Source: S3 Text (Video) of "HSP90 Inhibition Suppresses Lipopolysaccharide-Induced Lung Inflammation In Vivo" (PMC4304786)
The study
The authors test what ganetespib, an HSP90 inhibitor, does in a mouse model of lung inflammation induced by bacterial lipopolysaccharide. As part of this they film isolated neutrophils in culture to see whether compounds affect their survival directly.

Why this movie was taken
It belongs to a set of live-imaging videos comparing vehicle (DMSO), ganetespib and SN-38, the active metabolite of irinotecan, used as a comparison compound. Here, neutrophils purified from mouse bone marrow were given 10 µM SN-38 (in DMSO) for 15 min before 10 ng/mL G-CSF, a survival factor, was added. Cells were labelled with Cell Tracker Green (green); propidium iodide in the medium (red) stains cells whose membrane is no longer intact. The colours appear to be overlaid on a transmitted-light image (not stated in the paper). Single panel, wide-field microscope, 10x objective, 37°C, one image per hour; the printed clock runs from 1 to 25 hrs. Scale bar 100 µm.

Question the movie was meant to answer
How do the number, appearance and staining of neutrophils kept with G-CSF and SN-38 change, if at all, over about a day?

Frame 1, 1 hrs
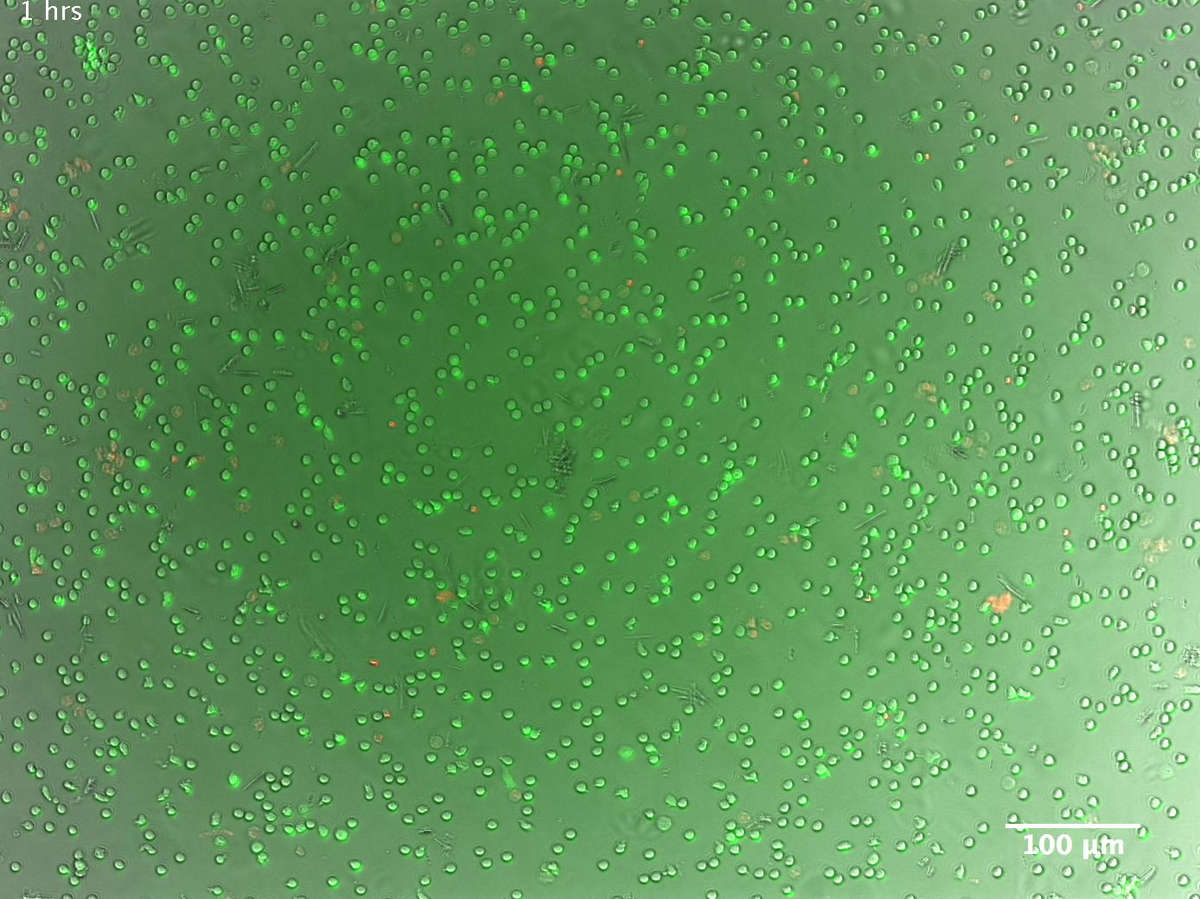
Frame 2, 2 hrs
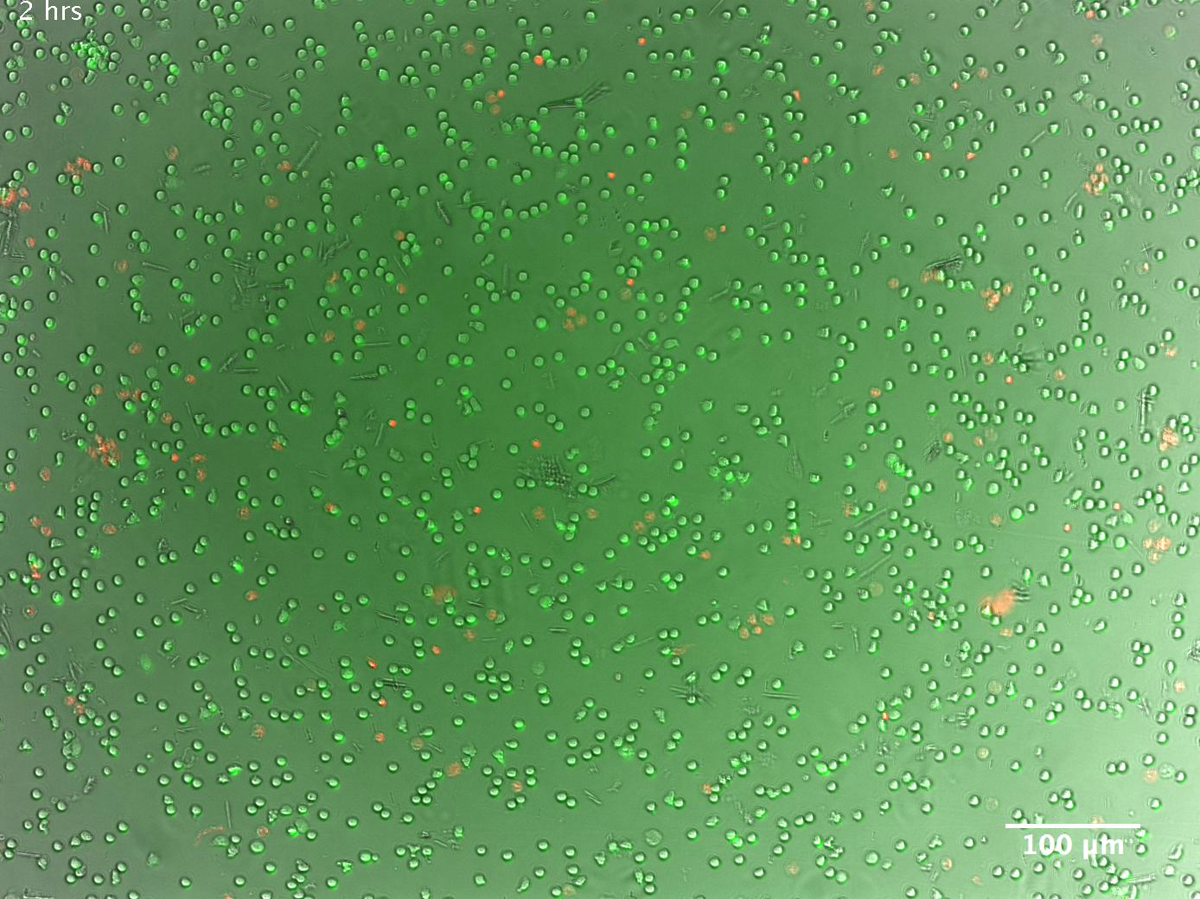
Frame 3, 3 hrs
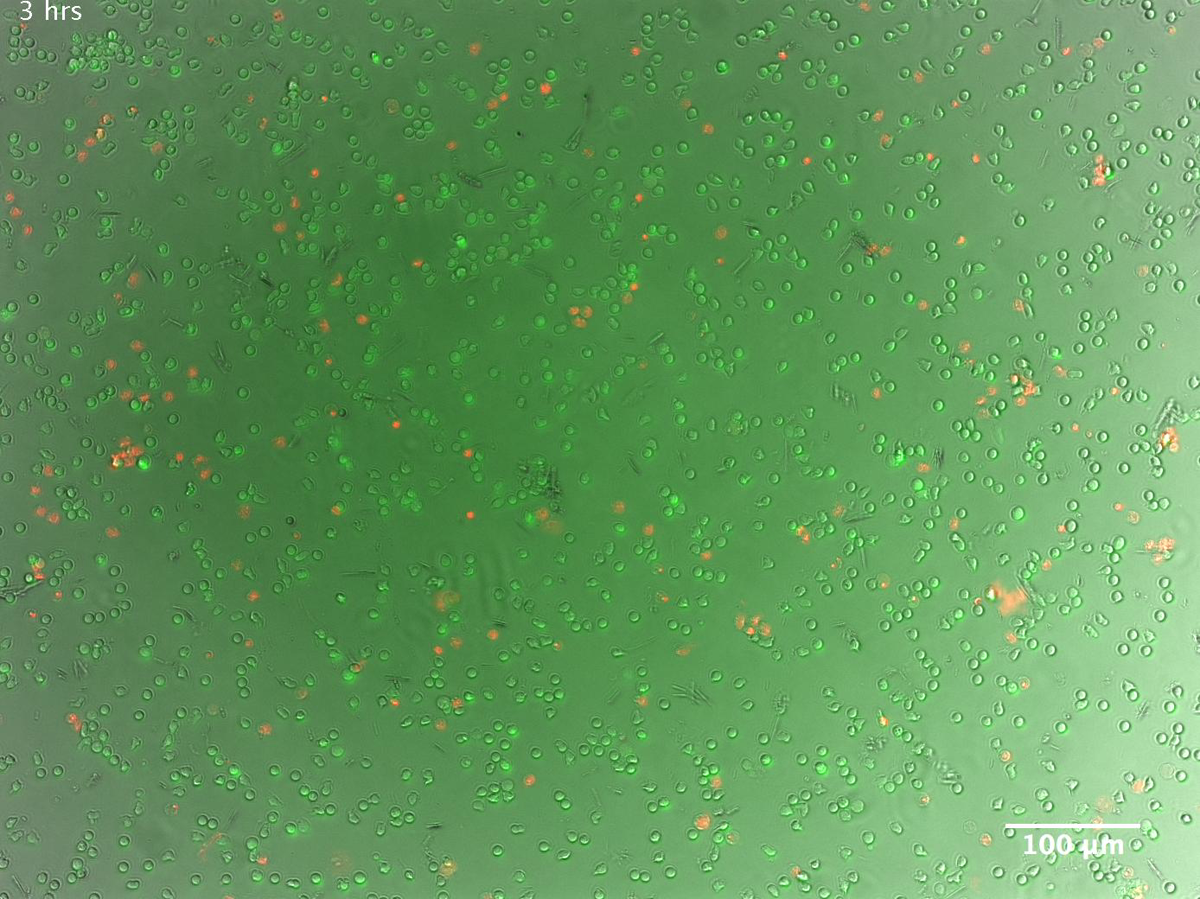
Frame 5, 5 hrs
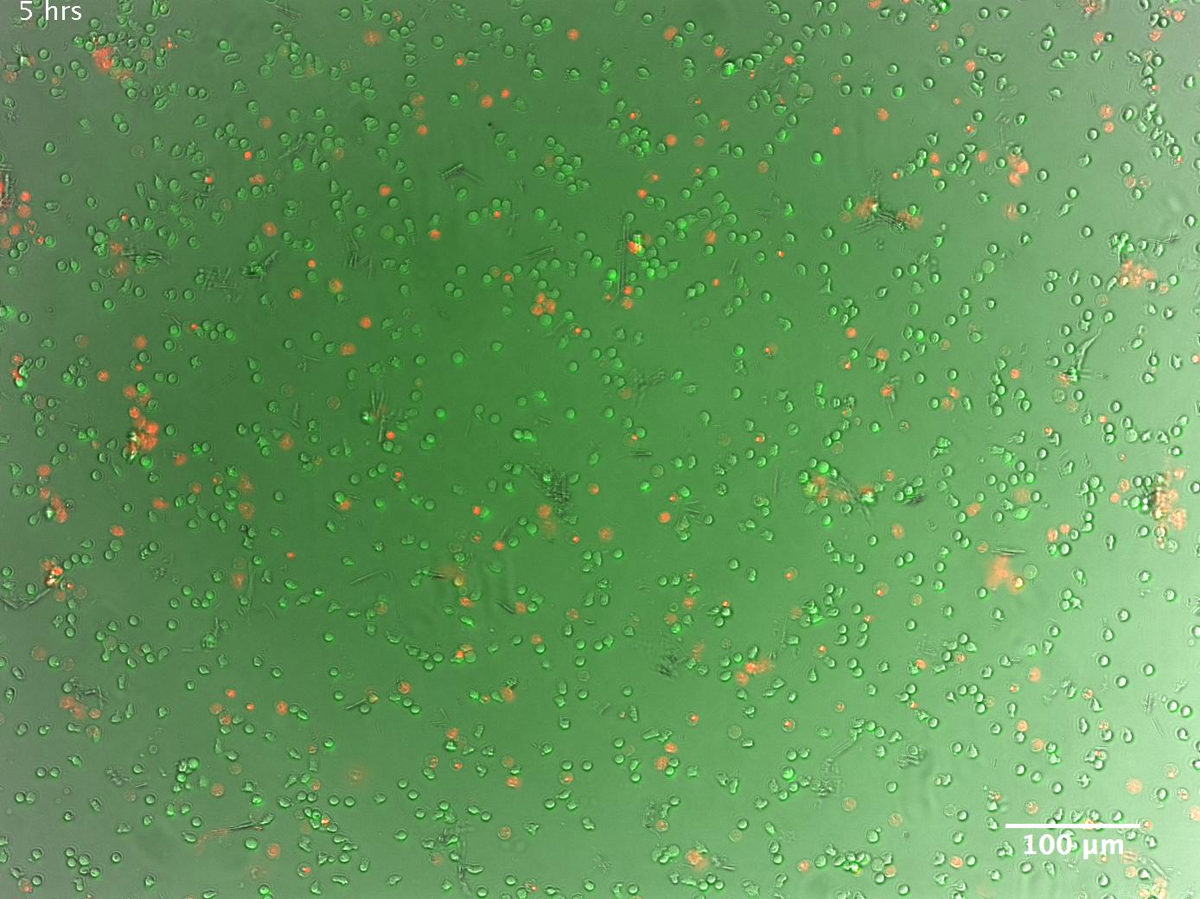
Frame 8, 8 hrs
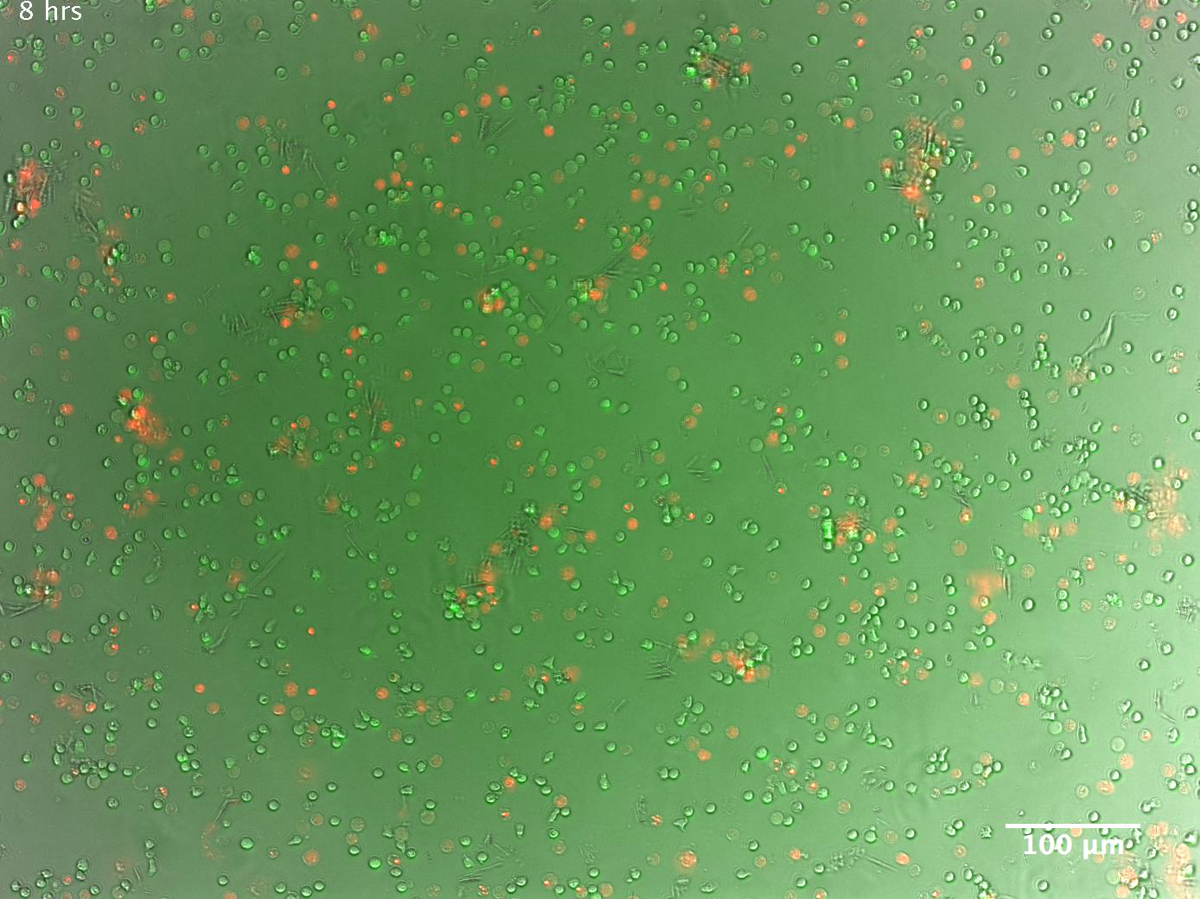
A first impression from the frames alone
Living neutrophils gather around needles and corpses, and the bundles turn, travel and merge. Seen: intact cells pack against dead cells and needles by 8 h, bundles shift in different directions, and two groups become one. According to the notes, vehicle cells form no comparable aggregates. Known: neutrophils swarm to particles and dying cells through LTB4 relay. Inference: cells may be hauling crystals too long to engulf, a collective sequestration response to precipitated drug. Sticking and drift are weaker but live alternatives early on. Cell-driven particle transport would make this a drug-particle effect separate from cytotoxicity.

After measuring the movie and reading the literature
Needle and dead-cell clumps wander, then stop
In one well with SN-38, bundles of needle-shaped particles and dead neutrophils turned and travelled tens of micrometres an hour for about eight hours, one named pair joined, and most then stopped; living neutrophils may have dragged or bumped them, but that cause is untested and no gathering of living cells around the needles could be measured.

The decisive tests are missing: there is no cell-free or actin-blocked well, no fast filming and no second SN-38 movie. What moves the bundles is therefore untested. The one test of gathering that could be run was negative: intact cells within 38 px of 10 hand-marked needle bundles averaged 4.4 against 4.24 nearby at 6 h, and 3.6 against 3.34 at 8 h. Green signal leaned upward at 6 h (p=0.08), and the detector misses packed or polarised cells, so weak gathering could escape.

What is seen is motion. Needles are present from frame 1. Six needle bundles followed by eye turned or moved, two piles without attached cells stayed still, and the named pair joined at 6-8 h, the only clear merger. Dead-cell objects, which could be tracked automatically, moved in 85 of 96 object-intervals starting at 3-8 h and in 22 of 54 starting at 9-10 h; hourly medians fell from 22-42 um to 2.6 and 1.3 um. Directions were scattered and frame drift small.

Needle bundles appear in 0 of 4 other movies, yet clump travel is not unique to SN-38. In 1 of 4, the GM-CSF vehicle well, a dead clump touched by intact cells turned and wandered, with hourly medians in that well reaching 52 um. A clump in S5 stayed nearly still.

The simplest cause is crawling cells sticking to and bumping debris, as Dictyostelium does with beads. Main-well cells look irregular and keep their places less than in the G-CSF vehicle well. Against this, one large bundle with few attached cells moved, one cell-free pile turned, single dead cells also shifted more in this well, and the halt came with hundreds of intact cells left. Local stirring remains a serious rival.

The needles are probably SN-38, dosed at 10 uM but soluble to 1.5 uM in PBS; their identity was not tested. The passages found in the paper do not mention them, and Figure 4B plots only PI-positive percentage. Crystals binding neutrophils into NET aggregates is known. What is left is one unreplicated well, useful mainly as a warning that this positive control contains particles.

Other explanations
(1) Local flow, jolts and loose settling with passive sticking, about 28%. For: single dead cells stationary 0.33 in main against 0.62-0.68 in the others at 3-6 h (matching of look-alike single cells is unsure), and movement of some bundles with few cells. Against: scattered directions rule out a uniform shift, not local stirring. A cell-free well would decide; none exists. (2) Directed swarming or collective sequestration of drug crystals, about 7%. For: green signal p=0.08 at 6 h, small excess around single dead cells. Against: no cell-count enrichment at 10 bundles at either hour; a clump travels without drug in S4. LTB4 is untested. (3) Released DNA or NETs as glue: untested, and compatible with (best) or (1). (4) Tracking or display artefact, under 5%: rotation and the merger are visible in raw frames.

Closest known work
Nearest, opened by passages: PMC6364505, Dictyostelium cells drag beads by unspecific adhesion; beads stay still until touched; cell groups move and assemble larger objects. Same: amoeboid cells and loose cargo. Differs: species, inert cargo, cell-free control. Left as possibly new: neutrophils with needle-shaped precipitate, in 1 well, with the cause untested. PMC4631600 (opened by passages): SN-38 soluble to 1.5 uM in PBS; no neutrophils. PMC3517988 (opened by passages): urate needles induce NETs and NET-crystal aggregates; no bundle travel in passages read. Abstract openings only: PMC6043642 and PMC5361057, microcrystals and NETs; PMC7372224 and PMC7184738, swarming with recruitment, which is not shown here; PMC10787834, neutrophils clearing dead neutrophils.

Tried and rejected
Automated needle detection and needle-specific displacement gave no output, so there is no automatic measure of needle motion; needles were judged by eye and hand-marked. Green-peak cell detector placed false points near red cells, replaced by template matching. Largest-object track of the S4 clump jumped between objects, so only the visual sequence of frames 5-14 is used. Position-persistence values are spoiled by jitter above 3 px in S2, S5 and some late main frames. S2's 17 of 22 moving at start 5 h with resultant 0.83 is frame jitter. S4 direction resultants of 0.29-0.79 (3-6 moving objects) are higher than main and do not exclude shared drift there. Rejected: measurable gathering at needles and motion being unique to SN-38.

